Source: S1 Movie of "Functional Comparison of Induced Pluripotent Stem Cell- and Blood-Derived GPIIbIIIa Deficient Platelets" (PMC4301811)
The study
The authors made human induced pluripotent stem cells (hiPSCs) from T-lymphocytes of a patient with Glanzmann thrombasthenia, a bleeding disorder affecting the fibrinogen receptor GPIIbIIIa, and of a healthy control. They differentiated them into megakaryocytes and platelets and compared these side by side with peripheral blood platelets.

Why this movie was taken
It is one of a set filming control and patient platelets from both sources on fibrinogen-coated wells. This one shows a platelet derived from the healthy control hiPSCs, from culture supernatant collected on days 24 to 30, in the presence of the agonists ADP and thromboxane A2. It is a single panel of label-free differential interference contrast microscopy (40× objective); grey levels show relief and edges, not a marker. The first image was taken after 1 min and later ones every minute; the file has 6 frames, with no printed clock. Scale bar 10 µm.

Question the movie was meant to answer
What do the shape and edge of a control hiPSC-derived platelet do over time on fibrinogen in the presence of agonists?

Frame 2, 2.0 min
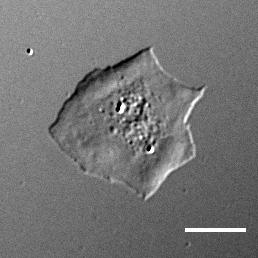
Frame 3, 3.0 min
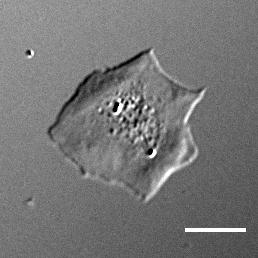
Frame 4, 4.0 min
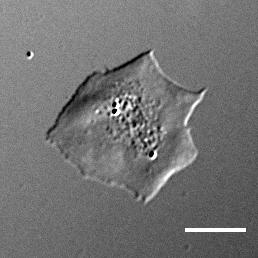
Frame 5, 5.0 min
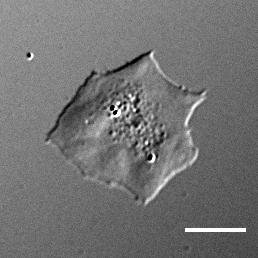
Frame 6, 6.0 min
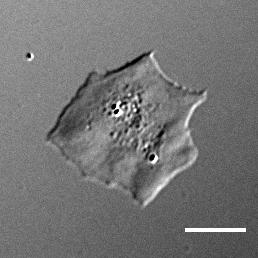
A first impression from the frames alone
A single ridge of thickness crosses the sheet while the nearby outline stays almost still. Seen: the ridge is absent at 1 min and lies against the jagged upper-left margin at 2 min. It then broadens, detaches, and moves inward and toward the far-left corner by about 2-3 µm per minute until it weakens at 6 min. Established: ordinary dorsal ruffles usually run centripetally, and actin waves have been described in other spread cells. Inference: this ridge runs obliquely, partly parallel to the margin, so it could be an actin wave, a ruffle, a membrane fold sliding between unequal anchors, or displaced cytoplasm. The background mentions no such internal wave in a post-spreading platelet. One event sampled once a minute cannot separate these, and different ridges could have been linked between frames.

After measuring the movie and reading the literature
A thick ridge drifts across one spread cell
In one large, already flattened stem-cell-derived cell labelled a platelet, a thickened band a few micrometres long drifts along and inward from the edge at about 1-3 µm per minute while the outline beside it barely moves, resembling edge waves already measured in thrombin-treated blood platelets.

What cannot be tested comes first. The movie has no actin, membrane, height or identity label and only one frame a minute, so mechanism is open. Repetition could be tested in one comparable cell, the flattened platelet of S3, and was not found (0 of 8 tracks). The claim is therefore about one event in one cell.

That event is real. After removal of a 1.3 µm drift, a dark/bright pair remains in the upper-left sheet in frames 2-6, well above background. Integrated along the DIC shear it is a thickened patch, about 3-4 by 1-2 µm. Its dark flank moves down-left along the margin and inward, 1.2, 3.0, 2.2 and 1.8 µm/min, with similar crest values over twelve settings. Both flanks follow the shortest possible order of positions; none of twelve control tracks elsewhere in S1 or in S3 does, though the window was chosen after seeing the ridge. Cell area is steady at 424-429 µm² and most of the adjacent margin stays within a quarter of a micrometre.

Several details fail. A patch near the top is already present at 1 min, but linking it to the ridge needs a faster step, and template and bright-flank measurements do not support the link. The ridge is not single: other bands are visible, yet they do not track steadily. Fading at 6 min is mixed.

The best explanation, at about 0.55, is a ruffle-like lamellipodial wave. The nearest paper that was opened, PMC5500533, measured waves along the edge of spread human platelets at 30-100 nm/s; ours is about 17-50 nm/s. It found them thrombin-specific, with low activity after ADP, in a rim that only temporarily covers the substrate, which counts against an exact match. Ventral actin waves in U2OS cells move at 1.6 µm/min. A sliding fold, displaced cytoplasm or linked separate ridges remain possible.

The source paper reports lamellipodia and flattening only; Fig. 4A prints two of these frames without comment, and Figs 2 and S4 and the S1 Methods add nothing on ridges. Fig. 2A shows that only 5.85 % of the plotted control hiPSC events carry both platelet markers, and this cell is 23 µm in equivalent diameter, so its platelet identity rests on the authors' label.

What is left as new is only the setting: no added thrombin, an hiPSC-derived cell, a static outline.

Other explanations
1. Membrane fold or tension wrinkle sliding between fixed corners (about 0.2). For: pinned corners, static outline and area, band roughly parallel to the edge. Against: about 3.5 by 1.2-2 µm, not spanning corner to corner.
2. Displaced cytoplasm or a bulge of the granule zone (about 0.1). For: inner end reaches the granules at 4-5 min. Against: begins at the margin.
3. Different ridges linked by eye (about 0.13). For: 1-min sampling, steps comparable with ridge width, uneven first step, other bands present. Against: ordered path of both flanks, absent in control windows.
4. Drift, focus or DIC artefact (about 0.02). Drift removed; local, signal 13 or more times background.
Ventral wave versus dorsal ruffle cannot be told apart.

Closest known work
NEAREST, passages opened: PMC5500533 (Sci Rep 2017), lamellipodium waves moving along the edge of spread human platelets, 30-100 nm/s, mean 50 nm/s, by scanning ion conductance microscopy. Same: raised feature at the periphery after spreading, overlapping speed. Differs: blood platelets, thrombin-specific, rim transiently covers the substrate; here one hiPSC-derived cell, ADP/TXA2, static outline, partly inward path. LEFT AS NEW: only the setting (ADP/TXA2, no added thrombin, hiPSC-derived, static outline), from one event.
PMC3206032 (passages opened): ventral F-actin waves in U2OS cells, 1.61±1.06 µm/min, independent of the edge; fluorescence, not thickness.
PMC3080874 (passages opened): membrane waves and circular dorsal ruffles in fibroblasts; analogue only.
PMC12355061 (passages opened): confined platelets; no wave text found.
PMC5481797 and PMC4776100: search abstract only.

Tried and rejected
Crest search along fixed normals was captured by granules and the edge. Template matching: raw frames edge-dominated, 0.2-2.7 µm/min, and r hardly better than no shift (0.81 v 0.77 for 2 to 3; 0.88 v 0.87 for 5 to 6); median-subtracted 1.3-2.8 µm/min, but open to median ghosts, and the frame 2 to 1 match was poor (r 0.35), against the frame 1 link. The integrated-excess tracker took a wrong object in frame 1; only frames 2-6 used. The first S3 crop cut the cell (redone). S3 sheet change (4-20 grey levels at left v 15-28 in S1) overlaps and is jitter-affected, so it does not separate the cells. S3 frame 8 jumped 6 px and could not be stabilised, so frames 5-10 there are a weaker control. Lower-right S1 ridge: not an ordered track (16 and 198 of 720). Segmentation of S4 merged or broke platelets, so no blood-platelet size is claimed.

